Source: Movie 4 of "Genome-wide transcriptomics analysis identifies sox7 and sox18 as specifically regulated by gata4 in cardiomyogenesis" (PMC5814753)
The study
The authors use animal cap explants, a pluripotent stem-cell-like tissue cut from Xenopus laevis embryos, as an assay for heart muscle differentiation. They use morpholinos (MOs) to knock down chosen genes and test what these do in the assay.

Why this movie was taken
It is the control-morpholino condition in a set comparing uninjected explants, Activin alone, and Activin with control, sox7, sox18 or both sox MOs. Embryos were injected with activin βB mRNA at the one-cell stage together with control MO; explants were cultured to control stage 45. Many explants are seen together in one field, in ordinary colour light microscopy (Leica M60 with MC 170 HD camera). There is no fluorescent marker. Frame interval, playback speed and scale are not given.

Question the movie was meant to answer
What movement, if any, do these explants show, in which of them, and what shape do they have?

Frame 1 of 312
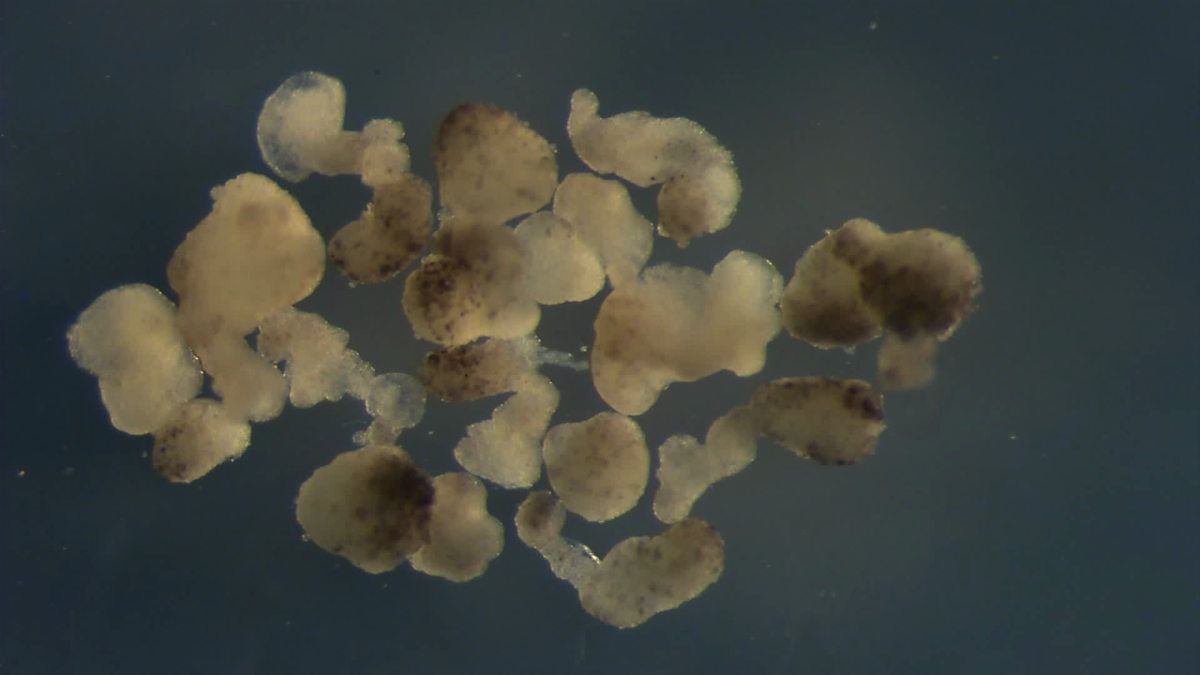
These explants are pieces of blastula animal cap, pluripotent ectoderm that in other work becomes ciliated, mucus-secreting epidermis, usually as rounded balls, when cultured alone. Here, activin βB mRNA should have made the cells secrete Activin, which signals through its receptors and Smad2/3 to induce mesoderm and endoderm. At suitable doses, GATA factors and other regulators then help some of those cells become cardiomyocytes, which couple electrically and contract rhythmically through calcium-triggered sarcomere shortening. The control MO should leave sox7 and sox18 active, so this movie sets the baseline for judging their knockdown: do regions of the explants beat?

By control stage 45, the roughly two dozen tissue bodies, some touching so that exact counting is uncertain, have clearly departed from simple spheres. Many are lobed, bent or drawn out with narrow necks, which fits Activin-induced morphogenesis such as convergent extension and the sorting of different tissues. Several have thin-walled, translucent swellings, probably fluid-filled vesicles, beside denser tissue. Dark patches and spots mark pigmented cells, either retained animal-pole pigment or perhaps melanophores. The tissues therefore look heterogeneous, but shape alone does not identify heart muscle, and a single frame cannot show contraction. Later movement must also be separated from ciliary drift and skeletal-type twitching.

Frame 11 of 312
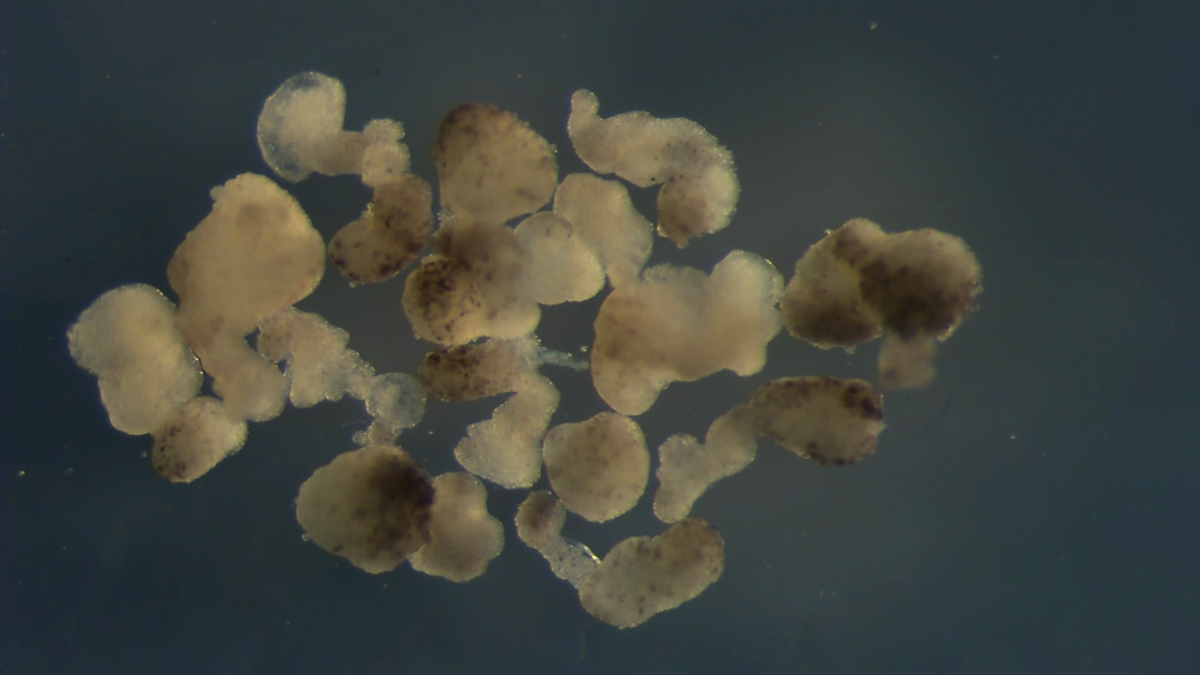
The small pigmented explant tucked beneath two pale neighbours contracts, so active tissue is at work from the start. Its pale free end pulls in from about frame 3 and is almost fully drawn in by frame 11, by some 3 to 4% of the explant's length, while the pigment-spotted far end moves much less and tugs only slightly on the pale neighbour it touches. A free end pulled toward a steadier one is what a local band of muscle would do, with calcium-triggered sarcomeres shortening and dragging the softer tissue around them. Cilia would more likely carry or turn the whole piece.

The elongated explant with a narrow neck and a pigmented body settles the other way by a much smaller amount over the same frames, possibly the end of a movement that began before the movie did. The jointed explant, with its translucent vesicle, neck and pigmented lobe, is quite still, so the dish has not been knocked.

One stroke is not yet a heartbeat. Activin can induce skeletal muscle as well as heart, so a return and a regular repeat at this same end are the evidence to look for.

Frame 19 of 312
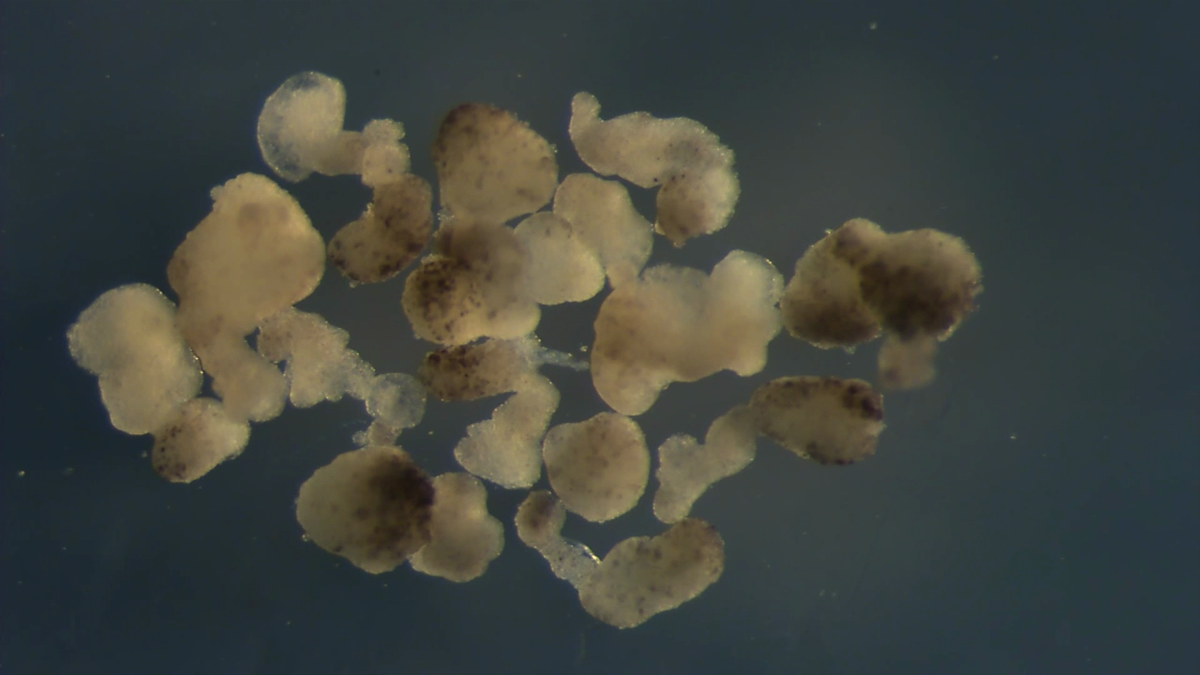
Two explants are now moving, each at its own time. The curved, narrow-tipped explant contracts: from about frame 12 its narrow tip swings inward and its pigmented lobe curls toward the tip, so the bend closes, and it is near its tightest by frame 19. The two ends approach each other by roughly 2 to 3%, which a rocking or drifting body would not do. Muscle running along the inside of the bend is the simplest cause, shortening as calcium rises in its cells.

The small pigmented explant is doing the opposite. Its free end is fully drawn in near frame 12, begins to slide out again and is most of the way back by frame 19. Muscle letting go as calcium is pumped back into stores, with the stretched soft tissue recoiling, would give this quick in-and-out stroke.

One piece tightens while the other relaxes, so a shared jolt or water movement is unlikely. The jointed explant and the large lobed pale one show no comparable stroke. Rhythm has yet to be shown.

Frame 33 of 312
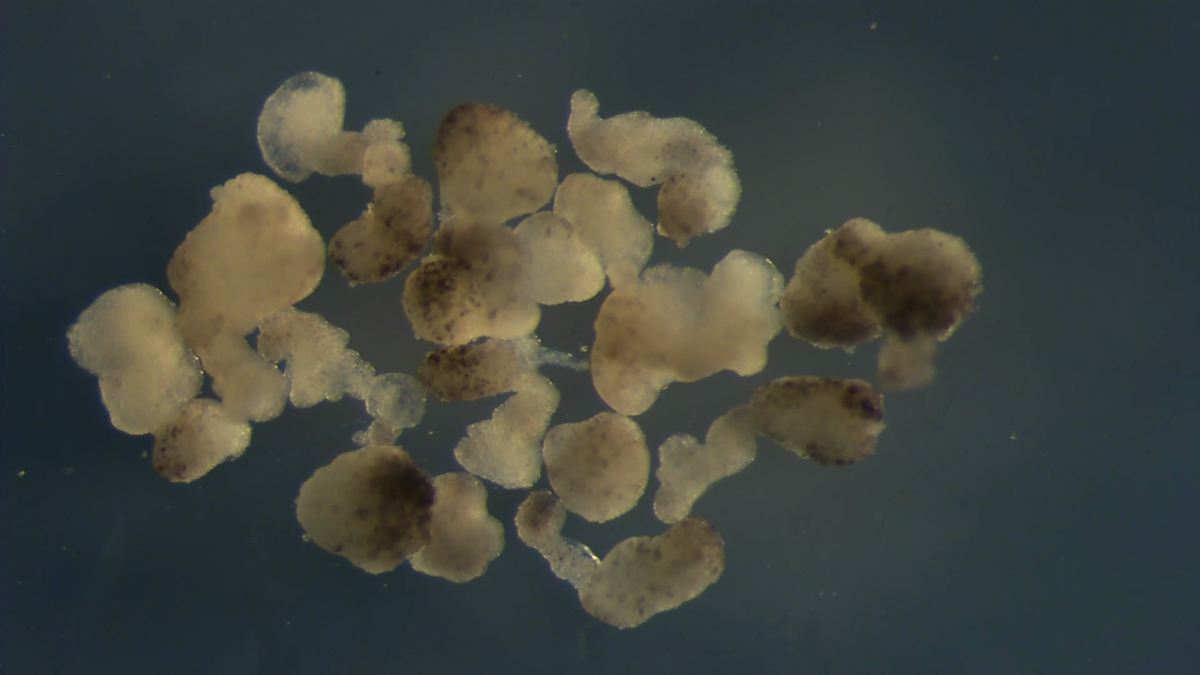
The curved, narrow-tipped explant completes a contraction cycle. It is tightest near frame 20, then its tip swings outward and its pigmented lobe uncurls, half the way back by about frame 27 and nearly settled by 33. The movement reverses the earlier closing along the same paths. That is how elastic tissue recoils when muscle relaxes, as calcium is taken back into stores and the sarcomeres let go. A slow pivot on the dish would not bring both ends home together.

The small pigmented explant is also fully relaxed by about frame 24 and then holds still, so it too has made one complete stroke. At the very end of the interval the jointed explant just begins to stir.

Three pieces therefore differ in timing, as expected if each has its own source of excitation. Two single strokes fit heartbeats but also isolated skeletal-type twitches. Regular repetition would be the stronger sign of cardiomyocytes.

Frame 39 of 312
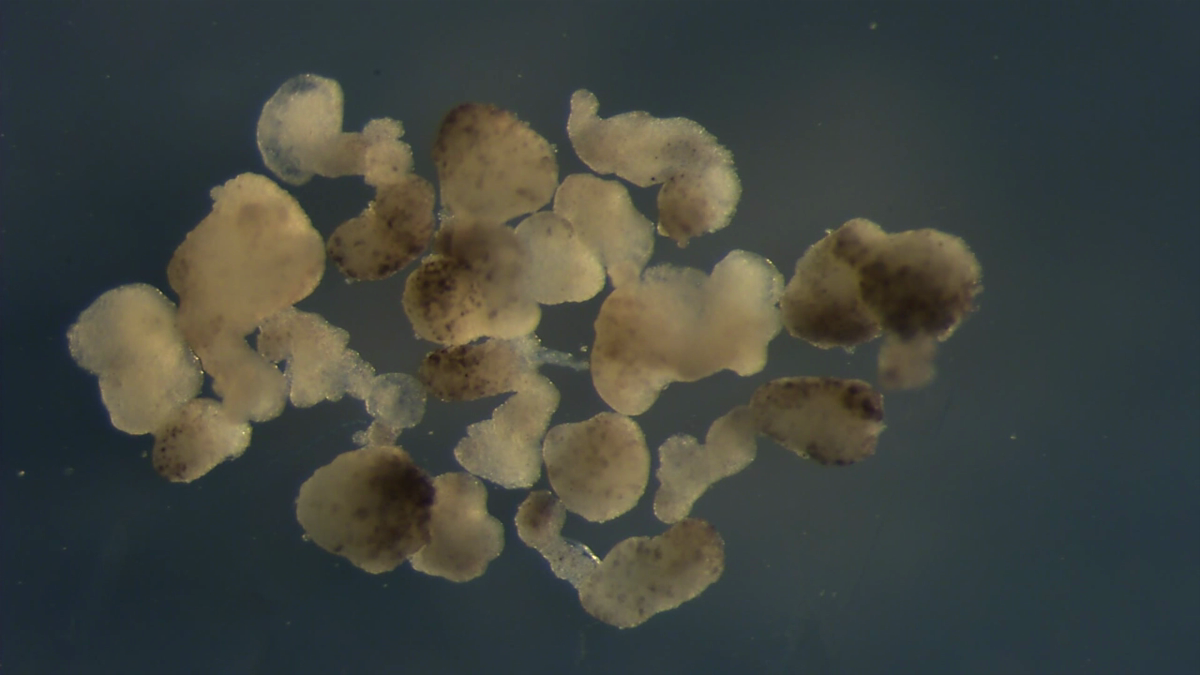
The jointed explant contracts quickly. From about frame 34 its translucent vesicle swings toward the pigmented lobe and the far end of that lobe lifts toward the vesicle, while the neck and the upper part of the pigmented lobe between them bow outward. By frame 39 most of the stroke is done. Two ends closing while the middle bulges is the bending of a curved body by an internal pull, so muscle along the inner side of the joint is more likely than drift. The soft vesicle, probably fluid-filled, is simply carried along.

Two other pieces start within the same few frames. The pale explant wedged between the curved, narrow-tipped one and the large lobed one draws its pointed end upward and away from the contact, and the necked explant with the pigmented body makes a fainter shift. These could be separate patches of muscle or, for the fainter one, a passive nudge.

The curved, narrow-tipped explant and the small pigmented one stay relaxed, so there is no common disturbance. Activin with the control MO has left contractile tissue in several pieces.

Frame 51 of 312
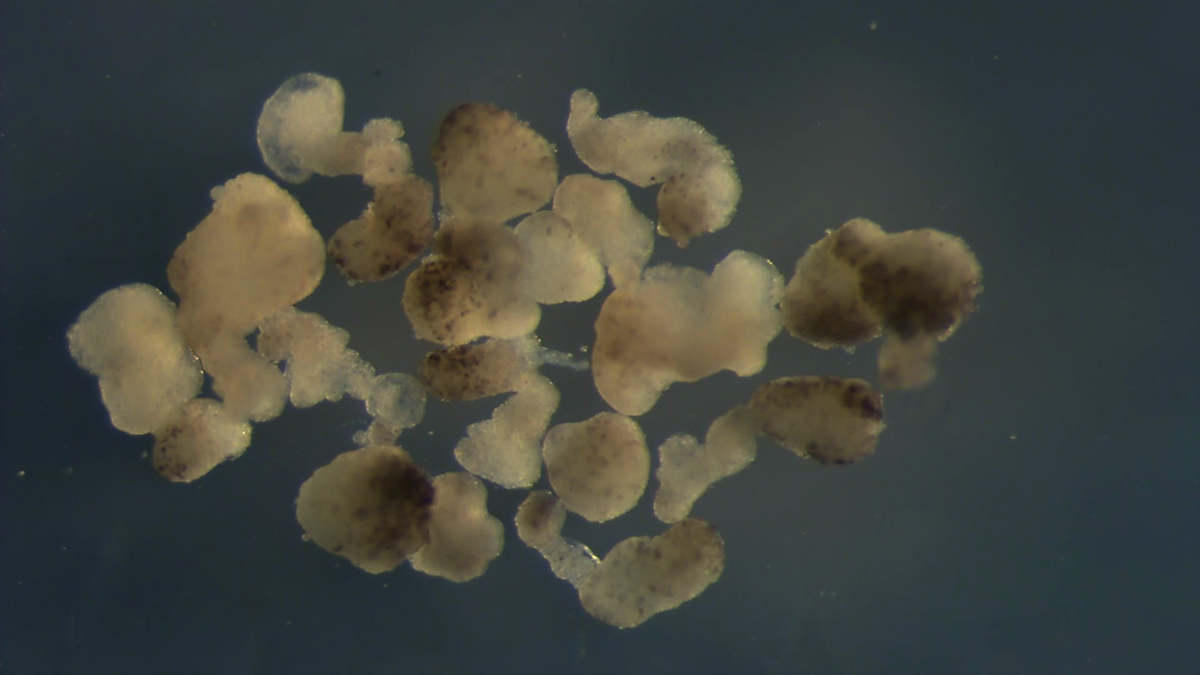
The jointed explant finishes its contraction and begins to relax. It is most bent near frame 43, then the vesicle swings back, the neck moves inward again, and about half the bend is gone by frame 51. Muscle relaxing as calcium is cleared, with soft tissue recoiling, would do this, and the direct turn from bending to unbending looks like one stroke of a beat and not passive settling.

The pale wedged explant is near its own peak at the same time: its pointed end stays drawn away from the large lobed explant from about frame 43 to 51. It lags the jointed piece by several frames, and the two do not touch. The large lobed pale explant also shifts, its lower lobe moving slightly inward to a maximum near frame 51. That could be contraction of its own or a push from its neighbour. The faint movement of the necked explant has come back to rest by about frame 50.

The small pigmented and the narrow-tipped explants remain relaxed. Several explants have now made one clear stroke each, but repetition is still to come.

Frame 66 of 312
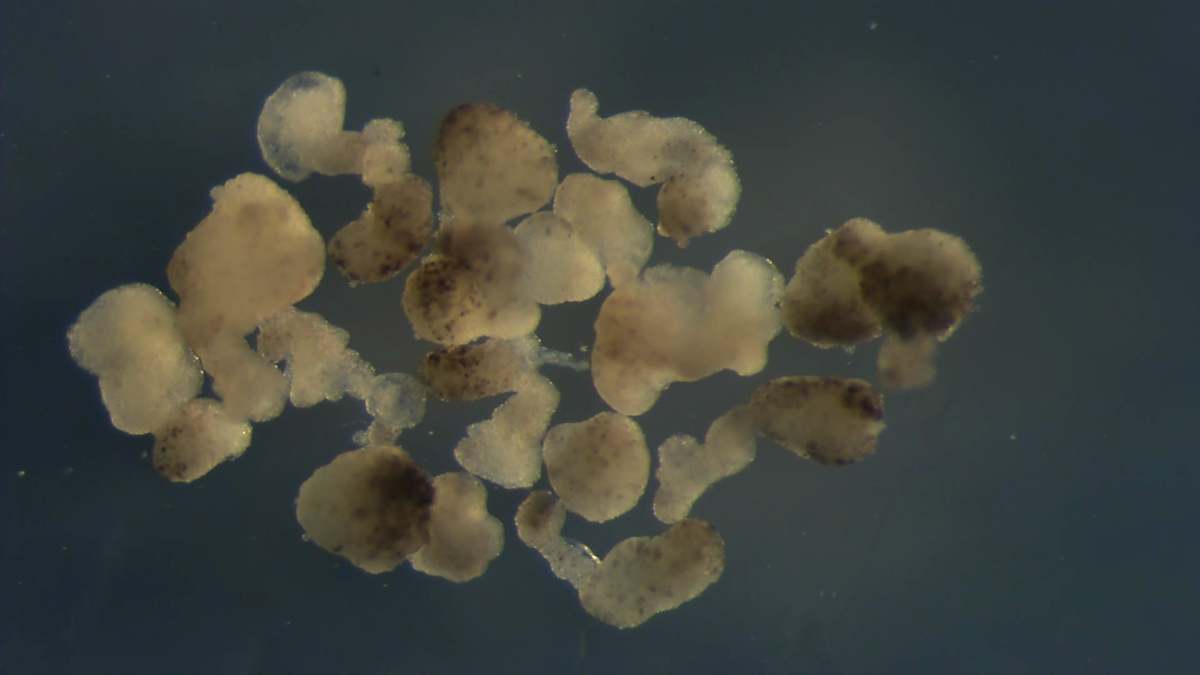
The explants relax, and no new strong contraction starts until late in the interval. The jointed explant unbends the rest of the way, with its vesicle and neck back at their starting positions by about frame 60. The pale wedged explant lets its pointed end down onto the large lobed one again, half way by frame 57 and complete by the low sixties. Both return to where they began, as elastic tissue does when muscle lets go, so their shapes record cycles of force and not growth or slow remodelling.

The resting phase is informative. Cardiomyocytes must repolarise and reload their calcium stores before the next action potential, so a quiet gap between strokes is what a slow pacemaker would give. The small pigmented explant has now been at rest since about frame 24, and the narrow-tipped one since the mid thirties.

Whether the next stroke comes at a regular time will separate a heartbeat from chance twitching. The frame interval is unknown, so these pauses cannot be put in seconds.

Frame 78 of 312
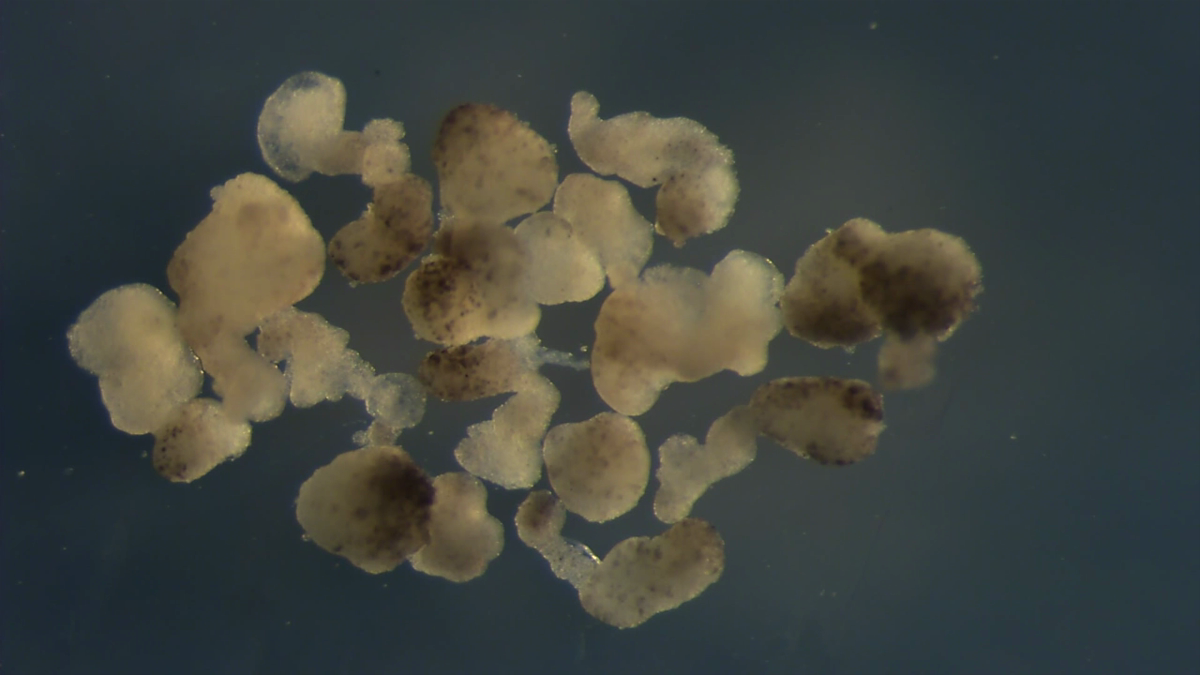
The curved, narrow-tipped explant contracts again, the first clear repeat at one site. It is at rest until about frame 73, then its tip swings in and its pigmented lobe curls toward the tip as before, and most of the stroke is done by frame 78. The movement starts about 61 frames after the earlier one, follows the same paths and has about the same size. A repeat this faithful points to muscle excited again through the same tissue, and it is too abrupt for slow rocking on the dish.

Two weaker movements accompany it. The necked explant with the pigmented body shifts for a second time, peaking near frame 78, about 38 frames after its last peak. The small pale, lobed piece at the centre, beside the rounded explant, begins to draw inward from about frame 69, more slowly than the others.

The jointed explant rests, which shows that these pieces are not driven together. If separate pacemakers set the timing, each explant should keep its own interval.

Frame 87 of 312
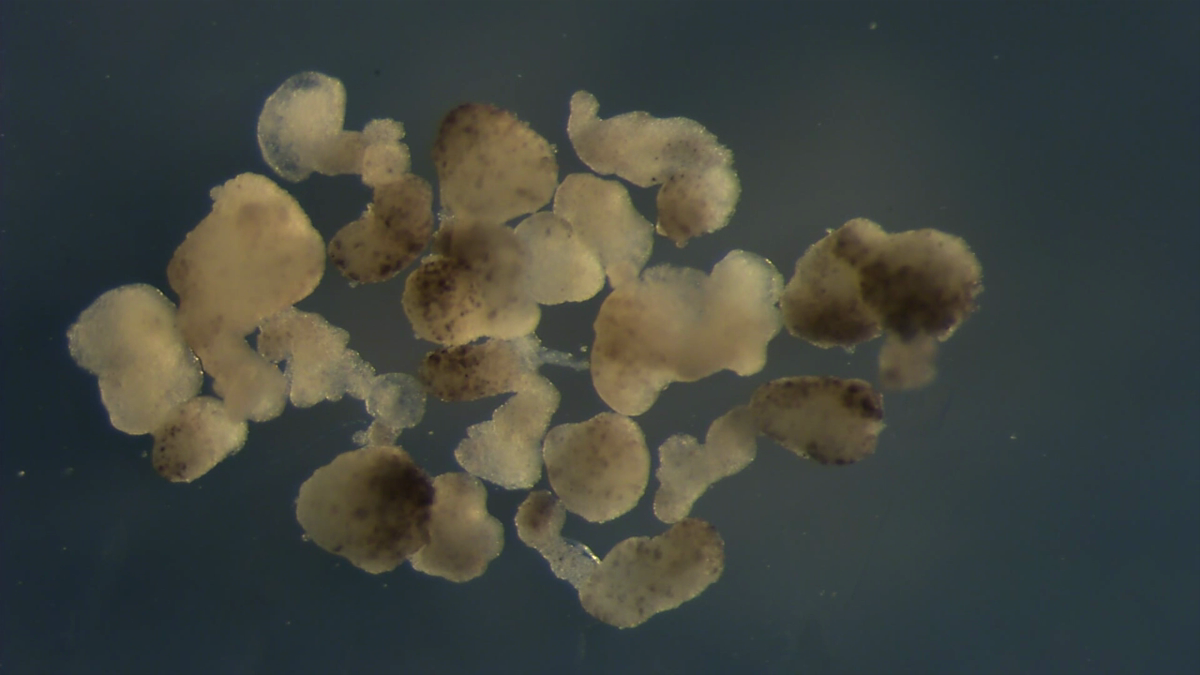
The small pigmented explant contracts a second time, so this site also repeats. Its free end begins to draw in at about frame 80 and is nearly at its innermost by frame 87, about 77 frames after its first stroke. The amount and direction match the first stroke, the far pigmented end again moves less, and its pale neighbours are only tugged. A calcium-driven contraction of one muscle patch, excited again after a long rest, explains this better than turning against its neighbours.

The curved, narrow-tipped explant peaks near frame 81 and is already almost half released by 87. The small pale piece at the centre reaches its own slower maximum. The large lobed pale explant starts to shift too, drawing its free lower corner inward, so it should not be counted as still.

The jointed explant stays at rest. Two explants have now repeated after different intervals, roughly 61 and 77 frames, as expected if each has its own pacemaker. Skeletal-type twitching can also recur, so the regularity of later intervals will matter.

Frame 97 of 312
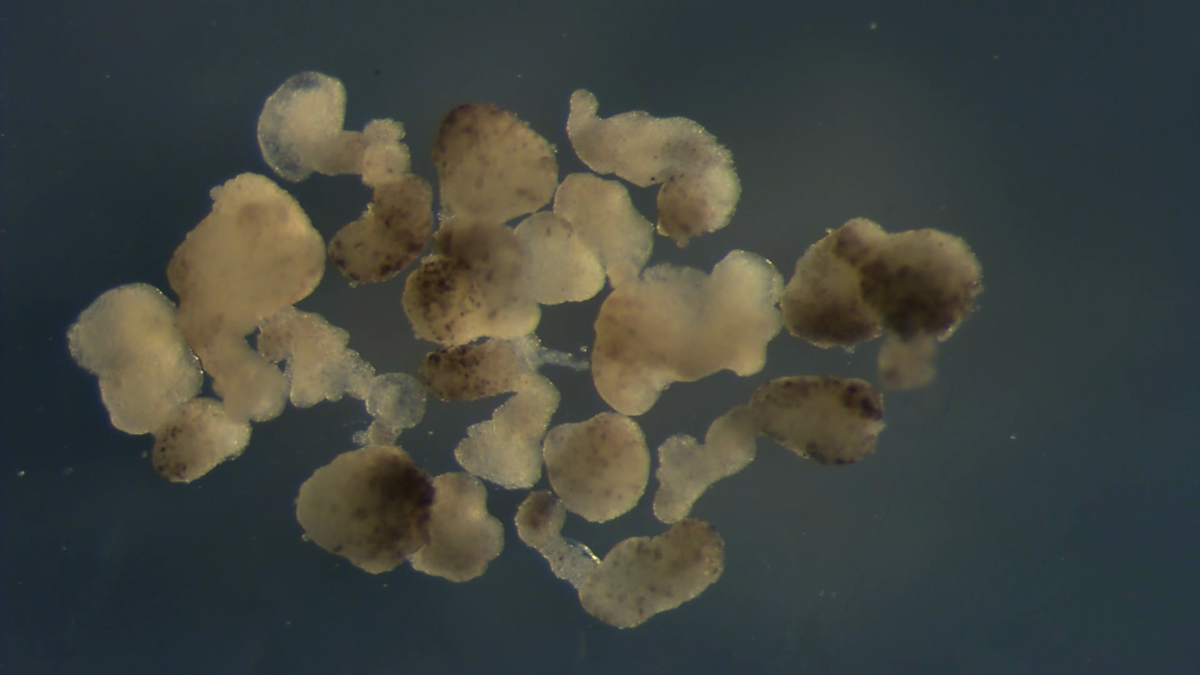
The small pigmented explant relaxes and completes its second full beat-like cycle. Its free end is furthest in near frame 89, is half way out by about 96 and is still settling at 97. It retraces the first cycle, and the return takes about as long as before. Quick shortening and then recoil fits a pulse of calcium released and cleared in the same patch of muscle.

The curved, narrow-tipped explant also finishes relaxing by about frame 93, completing its own second cycle. The large lobed pale explant reaches a peak near frame 94, its lower corner drawn in by about a hundredth of its width. The pale wedged explant that touches it does not pull at this time, so a push from that neighbour cannot be the reason and the large explant probably contains some contractile tissue itself.

The small pale central piece relaxes more gradually than the rest. With two cycles each in separate explants, repeated contraction is now established here, though its cell type is not.

